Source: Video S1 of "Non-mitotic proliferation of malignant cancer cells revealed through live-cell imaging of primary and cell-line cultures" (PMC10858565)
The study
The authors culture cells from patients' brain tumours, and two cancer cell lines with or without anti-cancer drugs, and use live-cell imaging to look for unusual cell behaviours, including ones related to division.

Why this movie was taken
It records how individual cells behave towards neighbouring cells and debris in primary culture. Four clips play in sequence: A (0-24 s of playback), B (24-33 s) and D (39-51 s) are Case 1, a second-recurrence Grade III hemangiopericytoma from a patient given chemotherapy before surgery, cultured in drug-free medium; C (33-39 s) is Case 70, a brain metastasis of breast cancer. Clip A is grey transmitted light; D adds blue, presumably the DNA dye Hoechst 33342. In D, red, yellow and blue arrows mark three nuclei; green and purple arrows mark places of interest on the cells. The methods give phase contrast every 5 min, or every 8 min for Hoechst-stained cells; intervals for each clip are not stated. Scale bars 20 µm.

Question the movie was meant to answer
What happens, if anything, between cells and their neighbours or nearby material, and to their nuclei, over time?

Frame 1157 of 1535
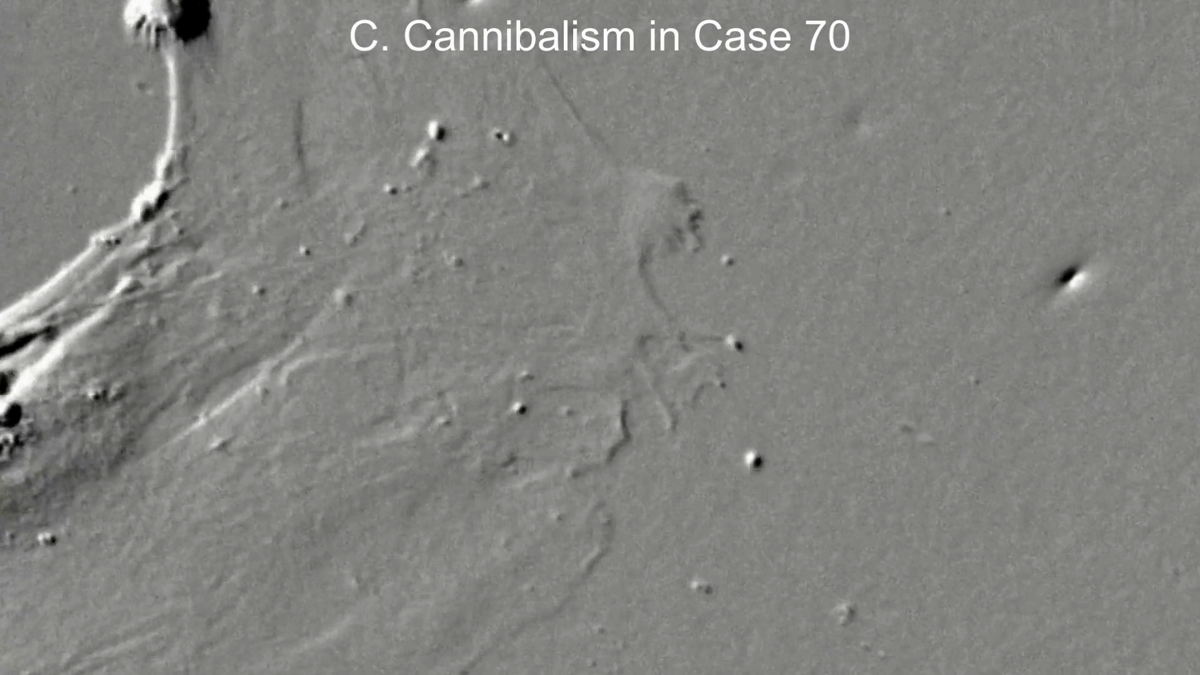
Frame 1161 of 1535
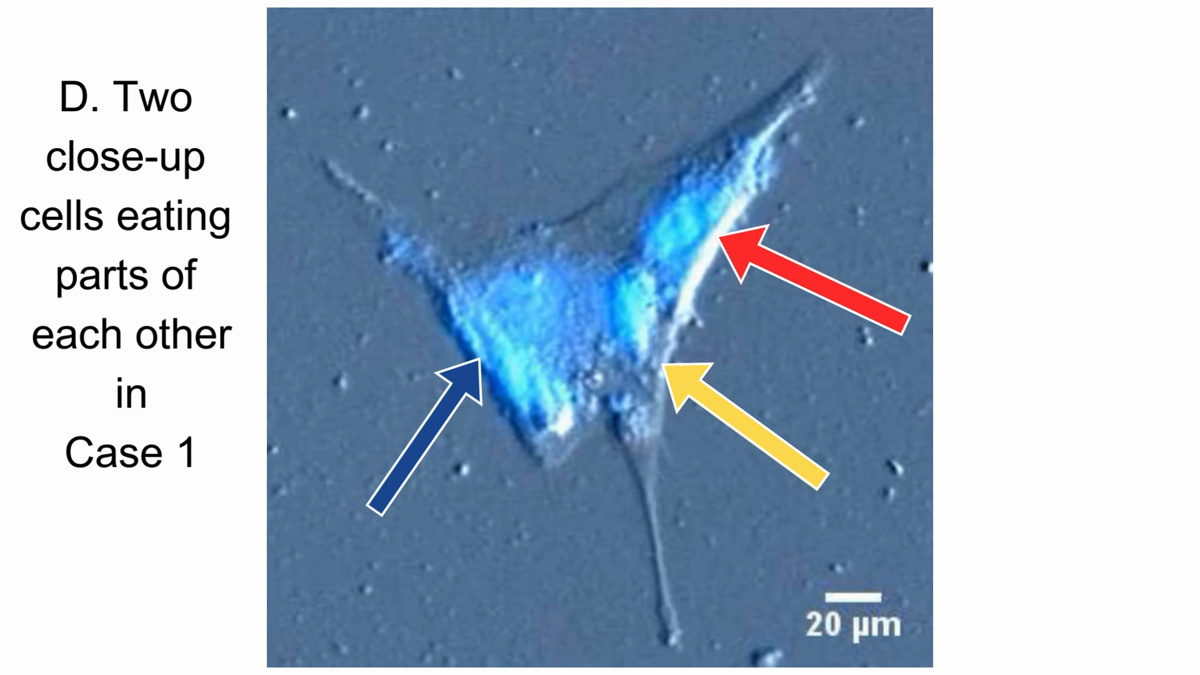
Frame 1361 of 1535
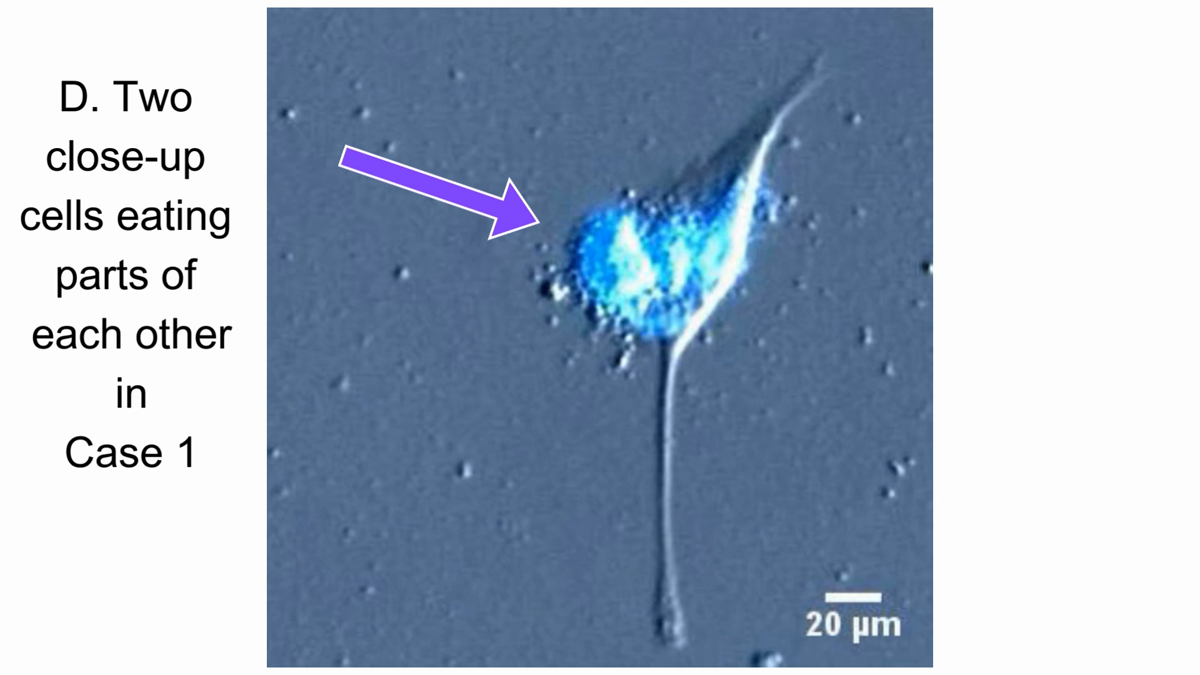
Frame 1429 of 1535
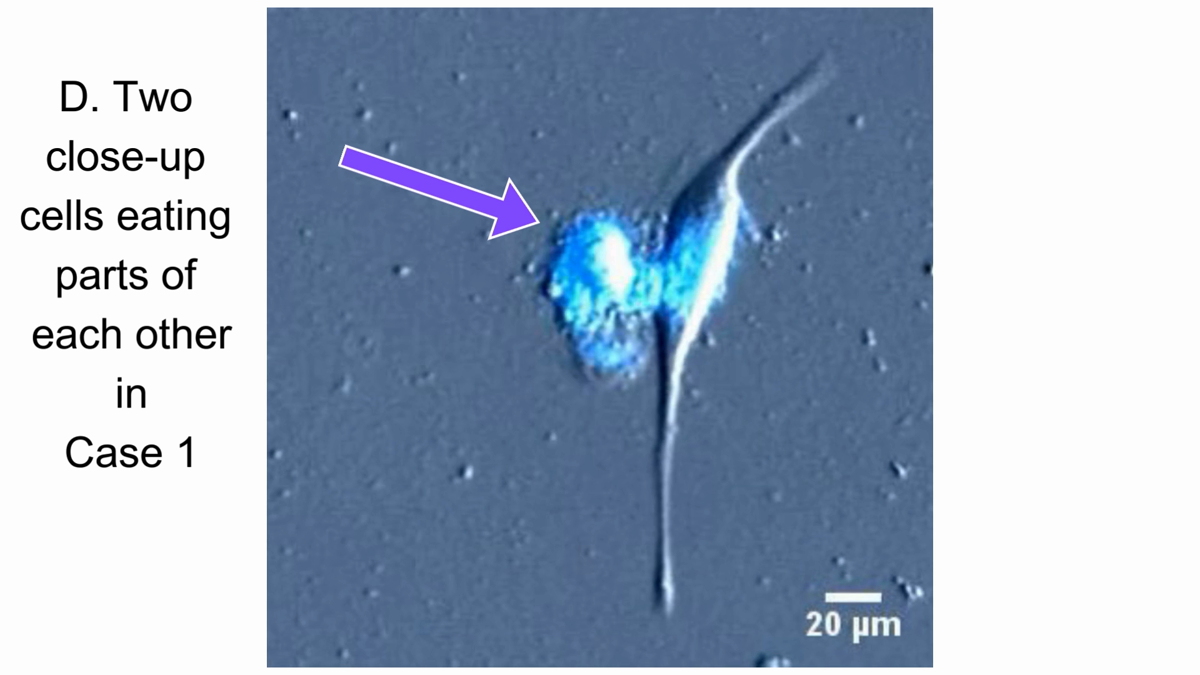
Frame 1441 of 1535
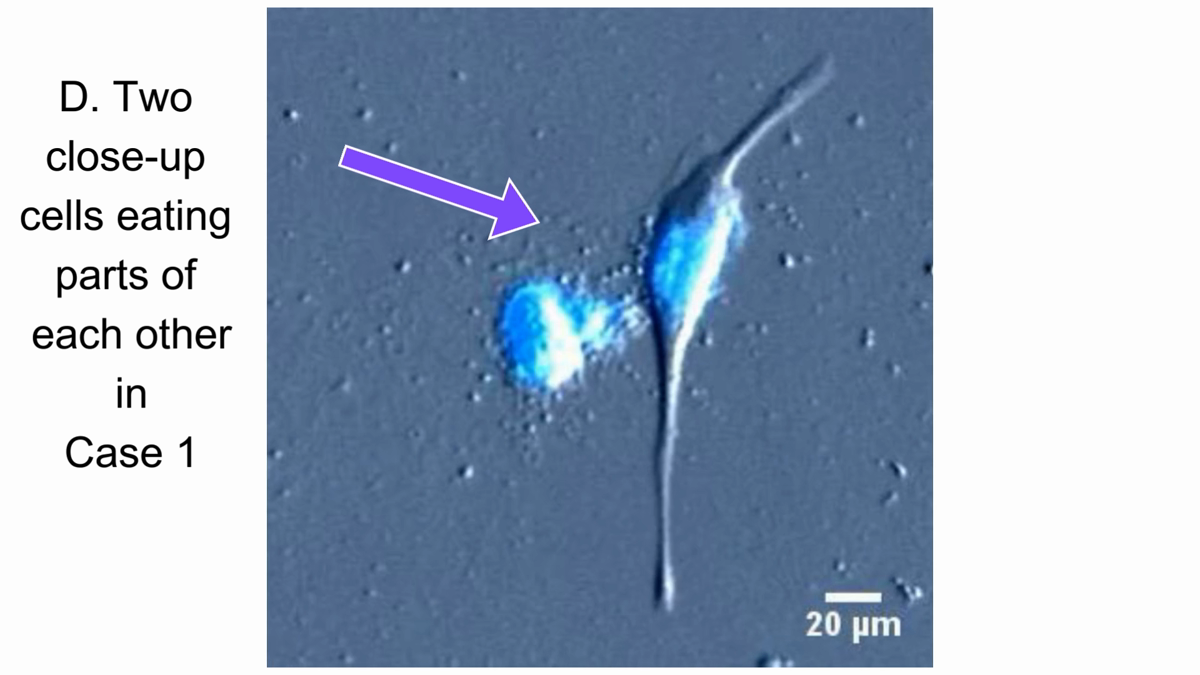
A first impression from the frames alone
The pair may be one multinucleate cell tearing itself apart. Seen: early on a single thin outline spans both bodies and several taut processes, with three arrow-marked nuclei. A boundary and gap then open between them by frames 1223-1267 while a bridging upper margin persists, and later a granular bridge thins to a tail. Inference: this fits a multinucleate cell or late-joined daughters splitting by traction, as well as two cells feeding on each other. Known: adherent multinucleate cells can split without mitosis by cytofission. The collapse and death-like look of the wide part leave other readings open.

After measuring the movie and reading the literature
Probably one cell dying beside another, not splitting
In the single pair filmed, one of two joined tumour-cell bodies pulls back its edge, abruptly shrinks, turns bubbly and disappears while the other stays, which looks more like a dying neighbour letting go than one cell tearing itself in two, though no test for cell death or for a membrane between them was made.

Is the joined pair in clip D one multinucleate cell tearing itself in two? The deciding tests, a membrane marker, a death marker and earlier footage, cannot be run, and there is one event only (1 of 1). What follows is morphology.

The pair begins within a common outline, with three arrow-marked blue areas and taut processes. The blue fills both bodies and saturates, so nuclei and their ownership cannot be counted.

A sharp convex border is visible by frame 1210 and withdraws about 6 um per distinct image to 1249, carrying the yellow-arrow spot with it. That spot's stain continuity with the wide body rises to 1249 and then falls, so this measure is mixed. A stained, textured sheet still lies between the bodies. I infer that it belongs mainly to the slender cell; this is not shown.

Between frames 1270 and 1279 the stained area drops from 2810 to 1272 um2 and the left edge moves about 58 um toward the slender cell. Omitted time there is not excluded: particle turnover is the highest of all steps, though not clearly apart. The body then re-expands somewhat, stays granular, bulges, hangs by a strand at 1441 and is absent from 1450, with nothing over 44 um2 left in the panel besides the slender cell. A body that was about 100 um from the panel's left edge probably floated away. The stain does not brighten, which gives no support to chromatin condensation.

This order resembles described apoptotic contraction and blebbing (PMC12528690), but no death marker was used. Two comparison clips, S4A and S7C, show parts drawing apart on a thinning thread with both still present, as in known traction cytofission (PMC6702736). Clip D lacks that stretch. Sampled frames of four movies gave no repeat, which is weak evidence.

The authors call the clip mutual eating or nucleus transfer. The slender cell's stain did not increase across separation (68.9k to 63.0k), but later reached 80.7k, unexplained. None of Figs 2, 3, 4 and 8 shows clip D.

For this pair I put a dying, detaching neighbour at about 65% and cytofission at about 18%. Nothing new in biology is claimed; the value is a caution about how one clip is labelled.

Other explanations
1. Cytofission of one multinucleate cell or late-joined sisters, with or without death of one part: about 18%. For: common outline, three marked areas, no resolved membrane before 1210, granular strand at 1441, multinucleate cells in Case 1. Against (1 of 1 event): from 1270 to 1279 the wide body moves toward the slender one, no lengthening taut bridge is seen, and one part is lost. Two comparison clips (S4A, S7C) thin to a thread with both parts present at clip end. Needed and not possible: membrane marker, earlier frames.
2. Mutual eating or nucleus transfer (authors' label): about 8%. Test run: slender summed stain 68.9k before and 63.0k just after separation, so no gain. Against that: it then rises to 80.7k and area 723 to 996 um2 by 1531, after the body has gone; spreading, overlay scaling or debris uptake are not separated. No vacuole or engulfed nucleus resolved.
3. Failed engulfment or riding followed by release: about 6%; fits 1279-1441.
4. Splice or display artefact for the whole event: about 3%; same field throughout, but omitted time at 1279 possible.

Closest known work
Nearest to my reading, opened: PMC12528690: apoptotic adherent cells round, bleb, retract and leave material, shown with annexin, caspase and several cell types. Same order of events; here no marker, one event, and a neighbour underneath. Nothing new is left except the relabelling of this clip.
Nearest to the first reader's reading, opened: PMC6702736: re-adhered fibroblasts divide by traction (cytofission) in 5-6 h through a septin-held bridge. Same: separation without a new mitosis. Differs: known failed abscission, defined bridge, separation into daughter cells.
PMC2645504 (opened): model of cytofission by crawling; no collapse.
PMC10858565 (source, opened): same clip, read as eating or transfer.
Abstracts only: PMC11394378 (amitosis), PMC8087448 (apoptotic contraction), PMC11468280 (Hoechst toxicity).

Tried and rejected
Nucleus counting and Hoechst condensation: not usable, overlay saturates, and p95 did not rise. First areas used a scale that included the bar's lettering; replaced by a check. Stain valley as proof of two cells at the start: inconclusive (90 and 78 at 1171). Drift as cause of border motion: rejected, 1-5 px against 46 px. Particle-turnover test for omitted time at 1270-1279: highest new fraction but not clearly separate, inconclusive. Particle count is threshold-dependent. Slender stain as test of transfer: no gain at separation, later rise unexplained.

